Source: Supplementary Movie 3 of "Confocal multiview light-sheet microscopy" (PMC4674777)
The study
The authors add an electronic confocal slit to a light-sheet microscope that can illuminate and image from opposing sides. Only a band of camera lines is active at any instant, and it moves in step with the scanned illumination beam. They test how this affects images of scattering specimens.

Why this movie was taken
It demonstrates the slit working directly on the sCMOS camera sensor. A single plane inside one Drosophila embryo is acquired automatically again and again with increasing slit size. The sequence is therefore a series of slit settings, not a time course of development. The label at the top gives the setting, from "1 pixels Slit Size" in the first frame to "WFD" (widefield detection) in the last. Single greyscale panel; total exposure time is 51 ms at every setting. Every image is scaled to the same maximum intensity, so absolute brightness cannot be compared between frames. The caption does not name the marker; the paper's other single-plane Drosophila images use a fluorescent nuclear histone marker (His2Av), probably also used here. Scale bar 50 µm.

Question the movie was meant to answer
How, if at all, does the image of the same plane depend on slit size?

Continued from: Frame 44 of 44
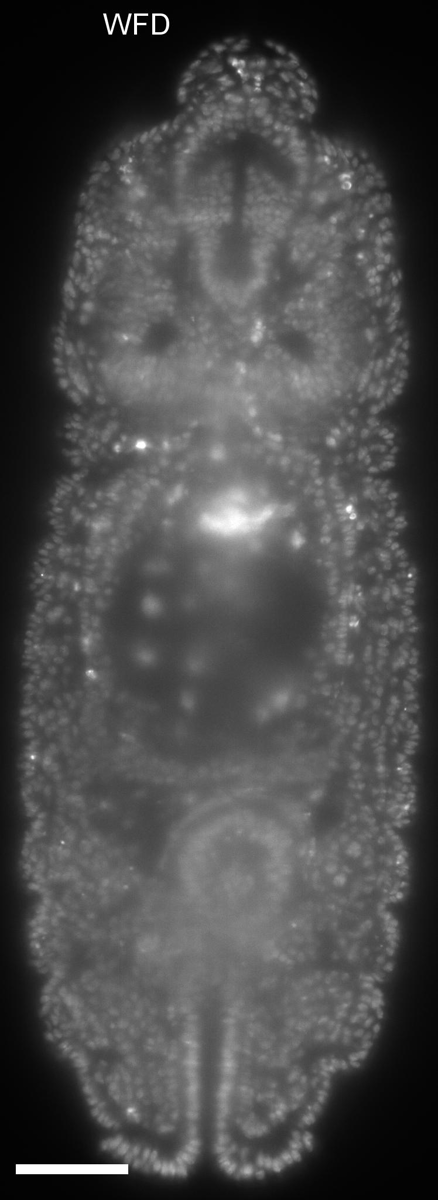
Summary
The embryo is well past gastrulation: its segmented epidermis encloses a probable foregut, a yolk-filled midgut and a posterior cleft that is probably hindgut. If the marker is His2Av, each bright oval is chromatin in one nucleus, crowded in epithelia and sparse in yolk. Progress runs by slit setting; elapsed time is not given.

At 1 pixel (frame 1), few photons from these nuclei reach the camera, so most are lost in grain. By 15 pixels (frame 4), epidermal nuclei separate; by 30 pixels (frame 7), so do the paired rows of the midgut wall. Streaks fade as the slit opens, probably because tissue bends the beam off the active lines. Nuclei stand out best, and the yolk is darkest relative to them, at about 40 to 55 pixels (frames 9–12). From there haze builds gradually while tissue layout holds and compact bodies slide, appear and vanish. In widefield (frame 44), scattered light greys the midgut interior, and nuclei everywhere lose contrast.

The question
Yes, the image clearly depends on slit size, in two opposite ways. Frames 1–7 (1–30 pixels) show nuclei emerging from grain and streaks as the slit admits more of their direct light. Beyond about 55 pixels, scatter wins. Relative to surface nuclei, the midgut interior roughly doubles in brightness between 40 and 160–190 pixels (frames 9 to 33–39) and is nearly four times brighter in widefield (frame 44). Surface nuclei lose close to half their contrast over the same range; they stay separable because they start with more, whereas posterior midgut-wall nuclei blend.

The best compromise is therefore broad but real, near 40–55 pixels. The authors' companion series, computed from one fixed data set, shows the same gradual rise in haze with slit size, so movement and bleaching cannot be its only cause. They still matter here: slit size apparently rose with time, the widefield image seems slightly shifted in plane, and rescaling prevents comparison of absolute signal.

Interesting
1. Compact bright bodies at the neck and beside the midgut travel several micrometres: about 5 µm for the brightest flank body (frames 21–43) and for an inner neck body (frames 15–43), while nearby nuclei shift by less than 1 µm. They could be dying cells or hemocytes carrying their debris; in other work, embryonic macrophages stay motile while carrying corpses [PMC7612538]. I am fairly sure they move relative to the tissue, but unsure what they are. Fixed-slit time-lapse stacks with hemocyte and caspase reporters would separate crawling, death and slanted objects crossing the plane.

2. The midgut yolk holds diffuse patches, the largest at its anterior end, which never resolve into nuclei. They could be clustered yolk nuclei or autofluorescent yolk; confidence is low. Imaging unlabelled embryos, and staining DNA or a yolk-nucleus marker, would decide.

3. The midgut wall shows paired nuclear rows, clearest along the flanks. They may be endoderm and its visceral muscle layer, whose contact matters because, in other work, Dpp from the visceral mesoderm signals to the endoderm and specifies midgut regions [PMC5599231]. The rows are definite and their identity moderately likely; layer-specific markers, such as Fasciclin III for visceral mesoderm [PMC3174947], would test it.

